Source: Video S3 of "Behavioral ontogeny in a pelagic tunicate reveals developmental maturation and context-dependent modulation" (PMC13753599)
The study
The authors film the appendicularian Oikopleura dioica as larvae, juveniles and adults, track body points with DeepLabCut, and compare posture, swimming and use of the arena between stages, and between adults inside and outside the house (the secreted mucus filter-feeding structure around the animal).

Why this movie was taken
It is the example of an adult swimming freely out of its house. Wild-derived, unsexed day-5 adults were filmed for 5 min in their houses, which were marked by adding Synechococcus cyanobacteria, then forced out and filmed for 5 more min. The arena is a circular agarose well with sea water, 10 mm across and 3 mm deep, lit by infrared LEDs (850 nm, dark field) and filmed with a monochrome camera at 30 frames/s. Here the background is bright and the animal dark, so the grey levels look inverted. There is no fluorescent marker. It is a single panel with no printed clock or scale bar; playback speed is not stated, and many frames are repeats. Other objects in the well are not labelled.

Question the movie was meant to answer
How does an adult outside its house move its tail and body, and which parts of the arena does it visit over time?

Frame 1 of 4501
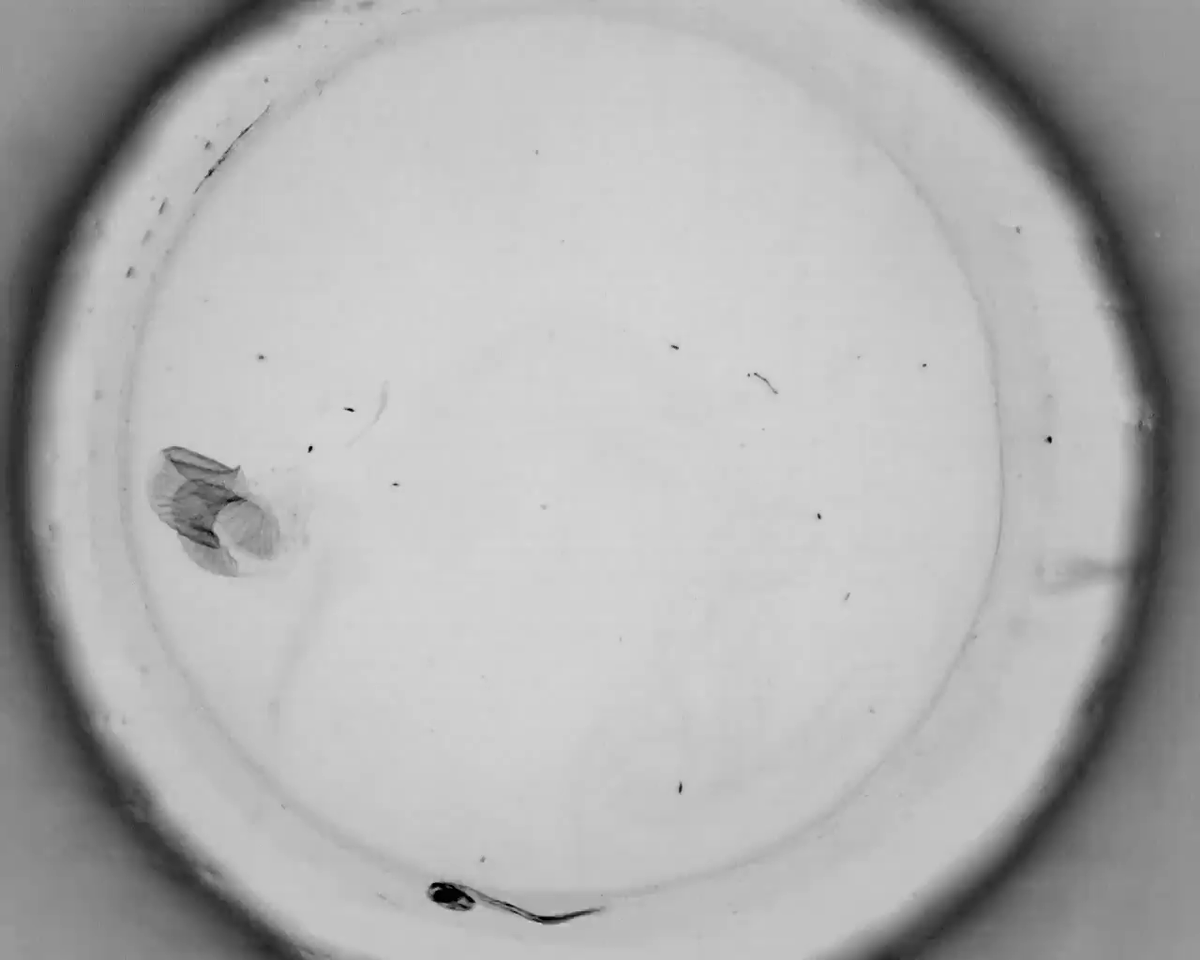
The system is an adult *Oikopleura dioica*, a tunicate that keeps its tadpole-like body for life: a compact trunk holding gut and gonad, and a long muscular tail stiffened by a notochord. In this species, motor neurons along the tail nerve cord drive a band of muscle on each side, and alternating contractions send bends down the tail. Inside the house, which the trunk epithelium secretes, those beats pump water through the food filters. Outside it, the same motor apparatus must propel the animal itself. The experiment asks how posture, tail movement and use of the arena look once that load and enclosure are gone.

The animal is now outside its house, at the margin of the well, its dense trunk and slender, gently S-curved tail fully exposed. That curve fits either a passing swimming bend or a resting posture; one frame cannot separate them. Far from it, near another stretch of the margin, lies a ribbed, folded, translucent object, probably the abandoned house: its pleated lobes resemble the filters, and trapped *Synechococcus* may explain why they stand out. With no animal inside to pump water, it should be passive. Whether the animal's place by the wall reflects preference or simply where it ended up after being forced out remains open.

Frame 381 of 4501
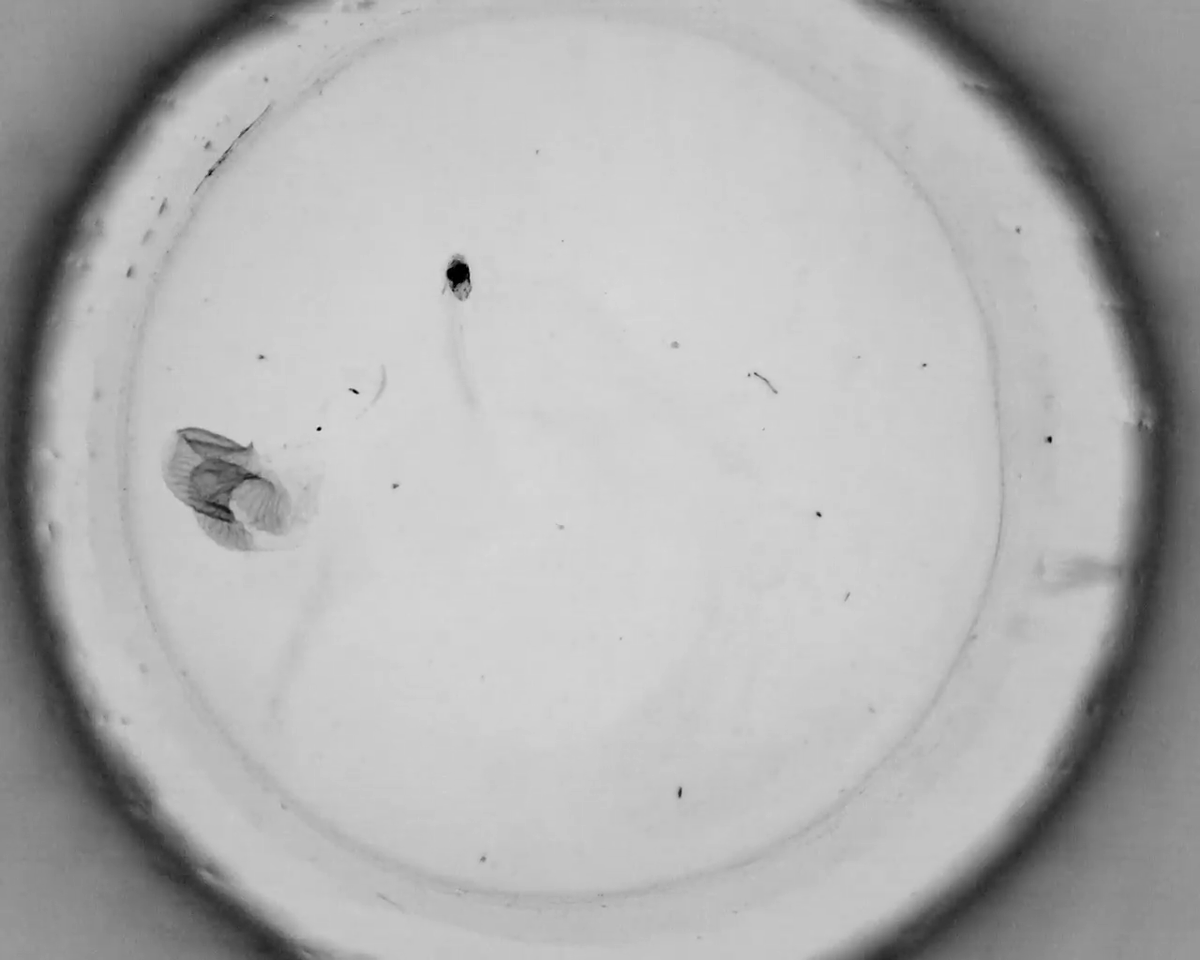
The adult alternates still holds with sudden runs under its own tail power. Its trunk stays in place for about the first 50 frames while the S-curve eases into a gentle arc, so that posture belonged to a rest. It then reverses beside the wall, slips slowly tailward and stops; a run the other way along the margin ends in a second hold, with the tail end hooked and dark for about 70 frames. A bend that persists without travel suggests sustained one-sided tension in the lateral muscle bands, or passive slack. Alternating contractions probably drive the runs, though single beats are not resolved.

The adult next passes beside the presumed house with its tail curled against the house's edge, returns to the margin and finally crosses open water. The wall therefore does not hold it, though one crossing cannot show a preference. The flat tail fades almost to transparency in some poses and looks dark edge-on in others, so its shading probably reports rolling or twisting, not shortening. The densest part of the trunk, probably gonad and gut, lies away from the tail.

The house and its nearby specks shift mainly during this close pass, carried by the wake or by brief contact, and barely during the last crossing.

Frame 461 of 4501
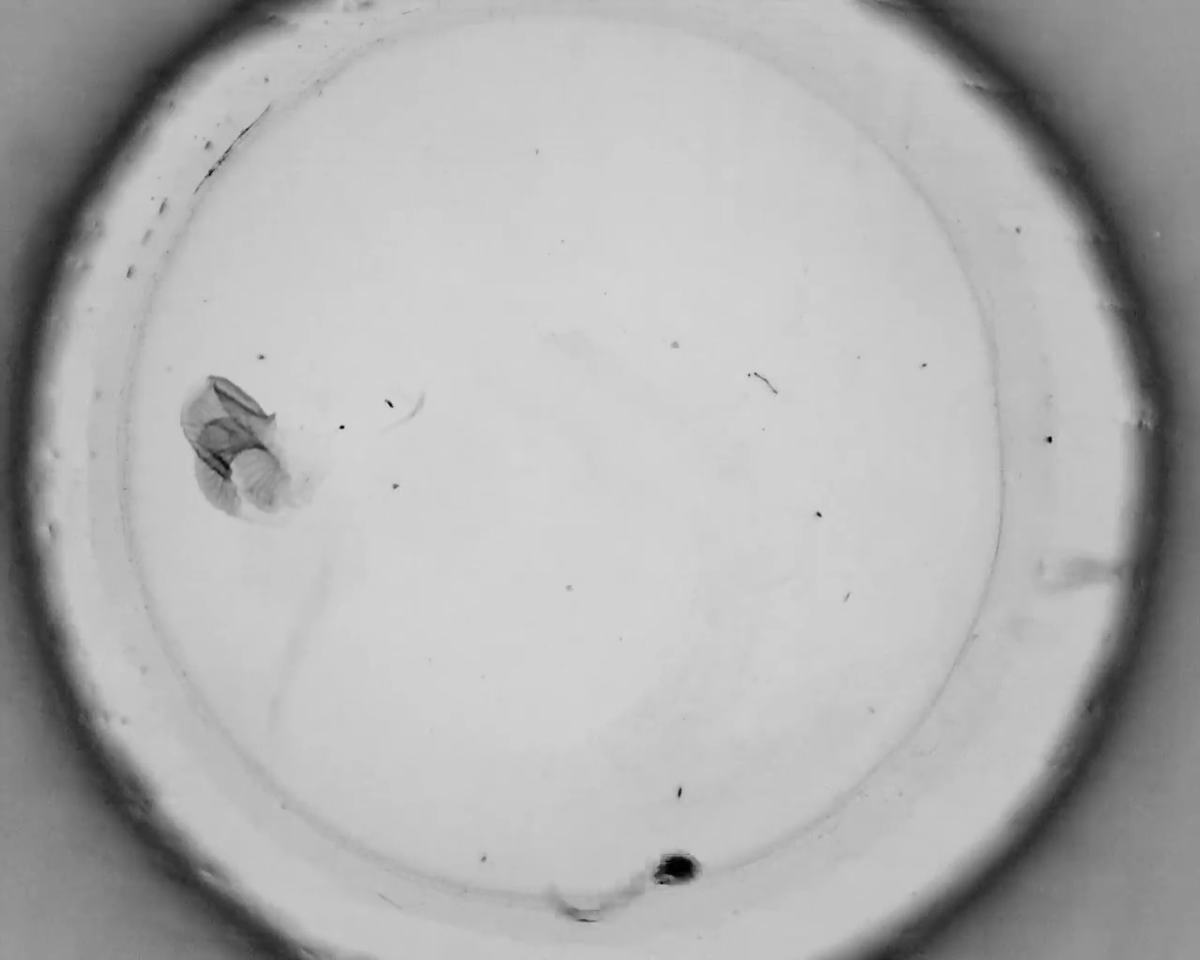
The adult alternates a pause in open water with a sudden swimming burst. It first holds its heading and moves forward only about one trunk length, while the far part of its tail curls sideways and stays hooked. A bend that persists with so little travel suggests sustained or uneven activity in the lateral muscle bands, or passive slack, more than a propulsive wave. The bent end darkens while the tail base stays pale, which supports the earlier idea that the flat tail twists edge-on.

The trunk then swings about a quarter turn, its tail end still bent, and by the final frame the animal has crossed more than half the well to the opposite margin, tail trailing along the wall. Motor neurons probably switched from a quiet state to rhythmic beating, though no beats are resolved and the trigger is unknown.

The presumed house shifts and rotates with its neighbouring specks only during this dash, while distant specks stay put, so a local wake or direct contact probably moved it.

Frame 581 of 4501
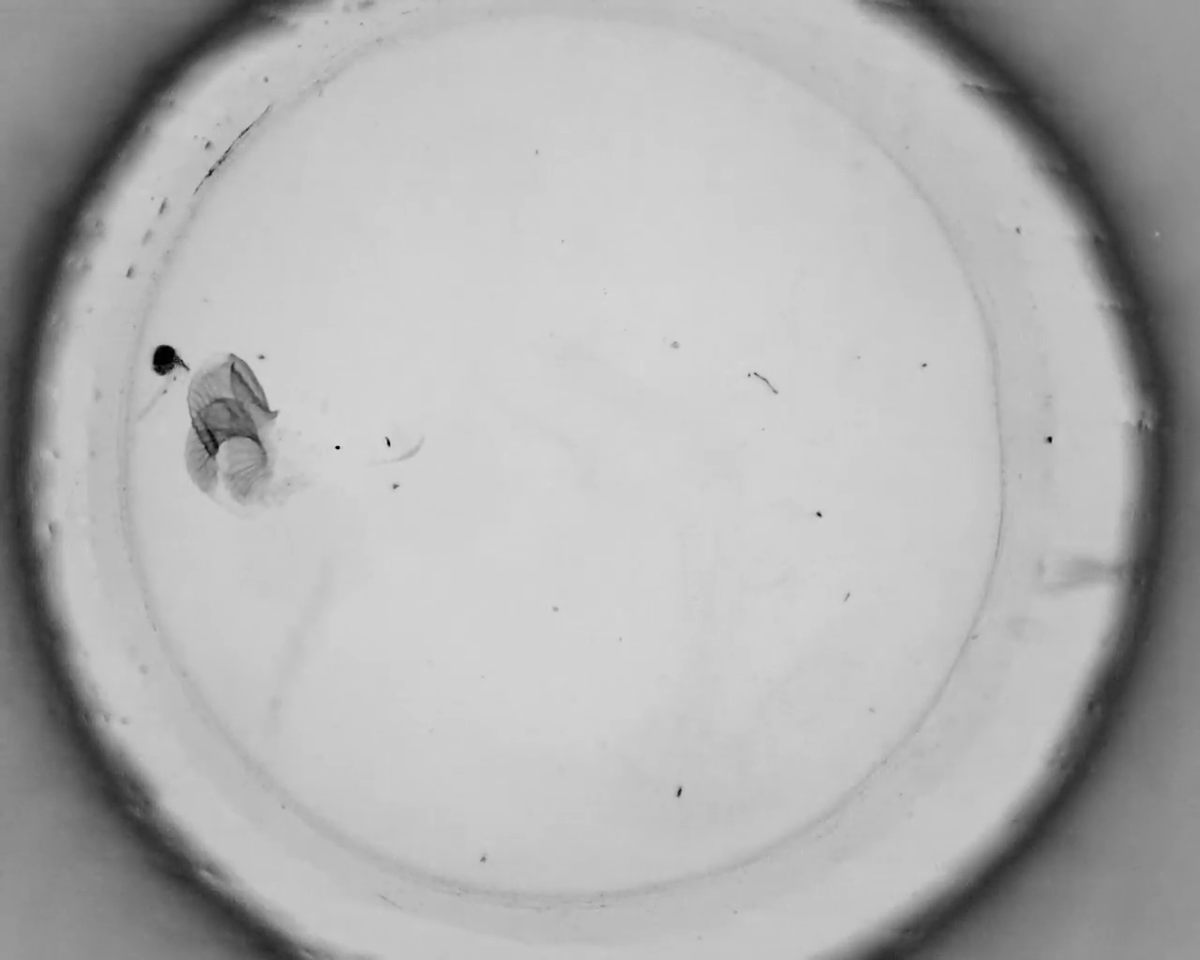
The adult alternates again between a swimming bout and a near-stop, this time at the well's edge. It runs trunk-first along the margin, reverses direction, then appears near the wall on the opposite side and enters the gap between the wall and the presumed house. Its tail trails along the wall, then shows a hooked tip, then a long smooth curve, consistent with bending by the lateral muscle bands, though individual beats remain unresolved. Repeated margin visits may reflect wall-following or a small well deflecting a forward swimmer.

Beside the house, the trunk then shifts by about one body length at most while the tail keeps a sharp bend near its base. Rhythmic drive has probably dropped, leaving sustained one-sided tension or passive slack. The trunk finally looks rounder, probably because the animal tilts or rolls.

The house slides toward the wall as the animal arrives, but turns mostly later, during the animal's last small move beside it. Contact or flow from the bent tail could turn it. The animal stays outside it, and stopping there need not mean attraction.

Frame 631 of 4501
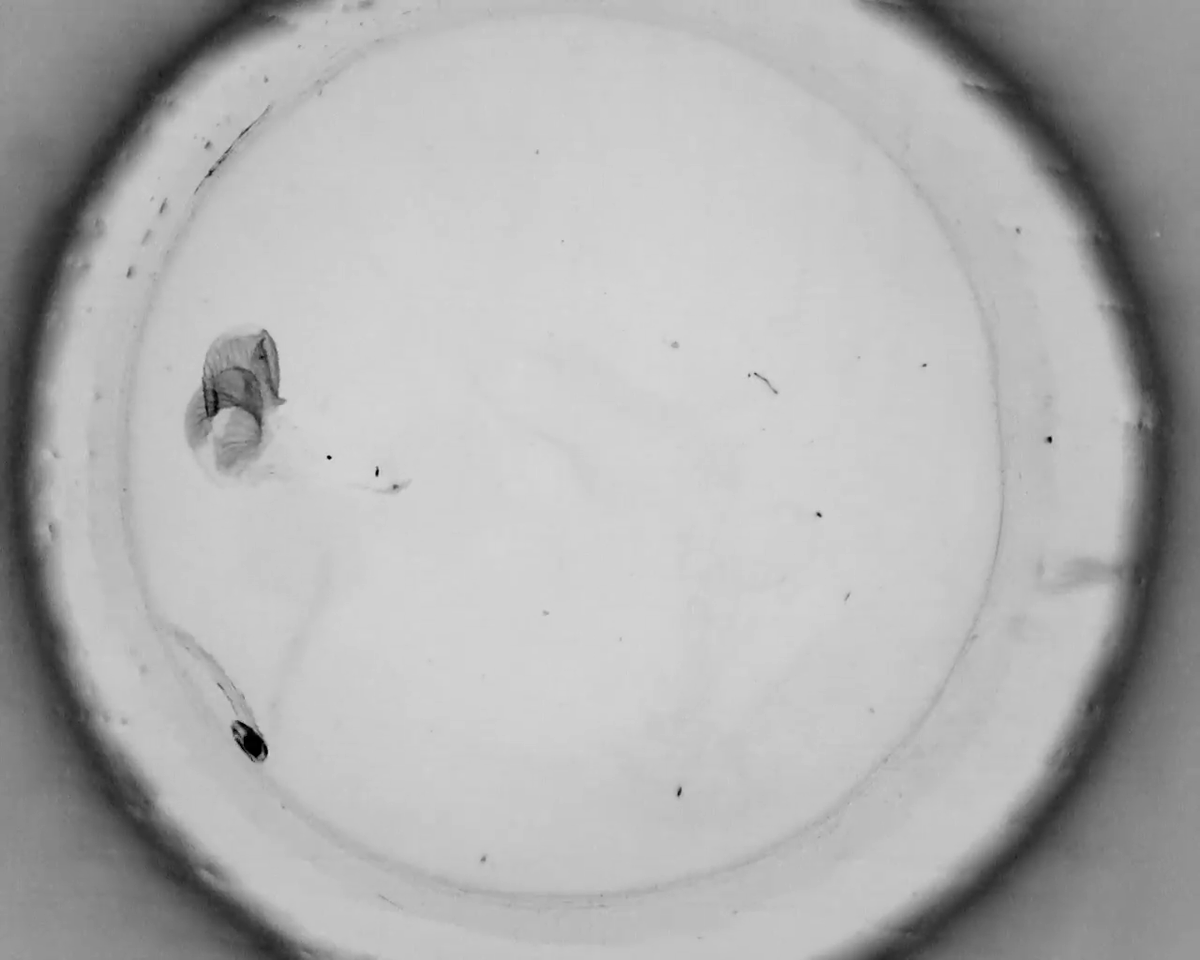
The adult holds still beside the presumed house, then makes an abrupt swimming burst along the margin, again alternating quiet and active phases. During the pause, its trunk barely travels, but the dark folded part next to it swings from the wall-facing side of the house toward the house's far end. This is probably a slow turn or roll with the tail kept bent, so low muscle activity fits better than complete inactivity.

The animal then covers about two-fifths of the well's diameter between consecutive views and slows, next advancing only about one trunk length. It ends trunk-first with its tail trailing in a smooth arc beside the wall, and the trunk looks narrower, probably because it has rolled. Rhythmic motor drive probably powered the burst, although beats remain unresolved and the trigger unknown.

The house stays put during the pause, moves at departure and keeps rotating with nearby specks once the swimmer is well away. Residual flow from the tail explains this continued motion better than ongoing contact, though a push at departure remains possible.

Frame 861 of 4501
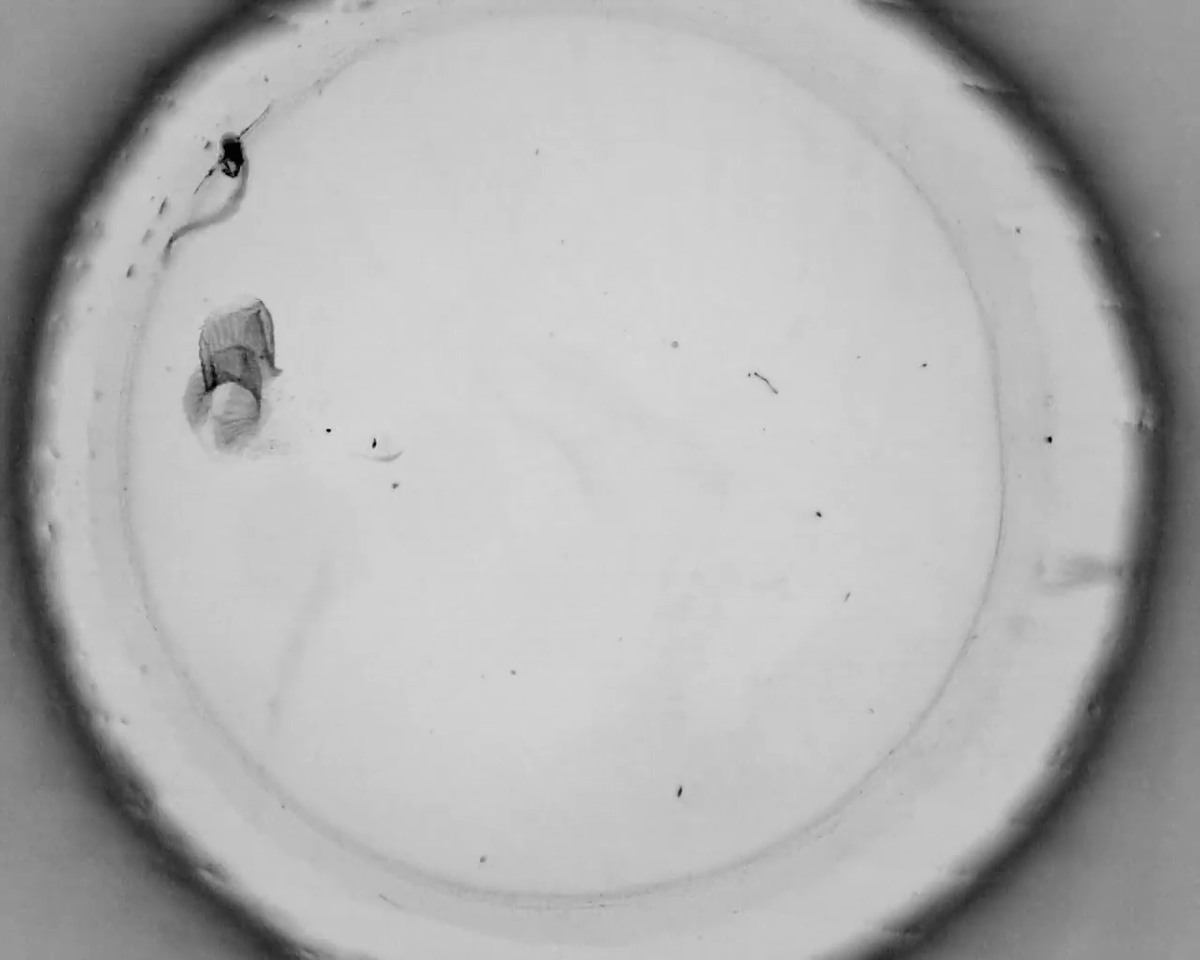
The adult continues its run-and-turn swimming, and its strongest bends build up while it pauses between runs. At the margin its trunk slips about half a trunk length tailward as the tail folds into a hook; it then leads with its trunk across nearly half the well. After a turn it stops again, and a deep C-bend forms over about 30 frames while the trunk hardly moves. It crosses back to the wall with its tail in a J, holds there, runs to the lower margin, then travels past the house to the wall beyond, tail in an S. Slow bending without travel fits sustained one-sided tension in a lateral muscle band, or slack, better than a steering stroke; alternating beats probably drive the runs. Some tails look faint mid-run, so rapid beating may blur them, besides twisting.

The house moves in small steps that coincide with the swimmer's runs, even from about half a well away, and hardly moves between them. Wakes therefore probably reach across this small well. Its nearby specks keep their distance and turn with it, probably tethered in house mucus, while a loose speck they pass stays put.

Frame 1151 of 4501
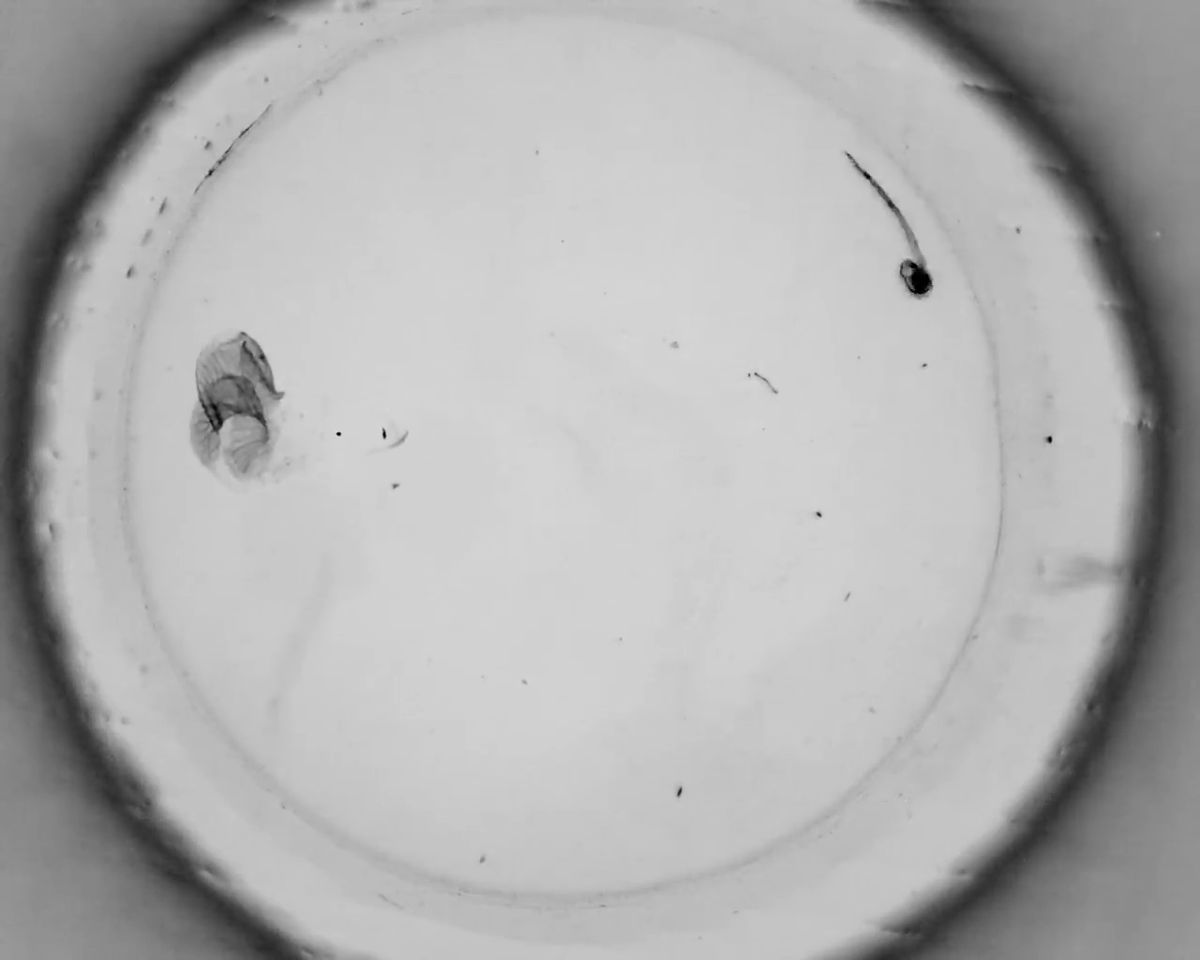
The adult strings its runs into a tight loop around the presumed house, then swims along the margin in stages. After a pause in open water it dives past the wall-facing side of the house, its trunk overlapping the house's edge and its tail coiled nearly into a ring; just beyond the house the tail is ringed again, and the animal then heads the opposite way through the gap by the wall. The coils fall within this fast reversal, which supports strong one-sided contraction of a lateral muscle band as the steering stroke, though a snapshot could also catch a large beat. Its trunk blurs there while nearby specks stay sharp, probably from fast motion or a change in depth.

It rests in the gap, then reaches the far side of the well in several short runs separated by stops. Alternating beats, still unresolved, probably power the runs; the tail trails in arcs as heading follows the margin, consistent with smaller corrections or deflection by the wall. The dense trunk end, probably gonad and gut, leads.

The house rocks as the animal circles, and its adjacent specks move along while the one just below them does not, favouring mucus tethering. Overlap in the image does not prove contact, and the animal passes without re-entering.

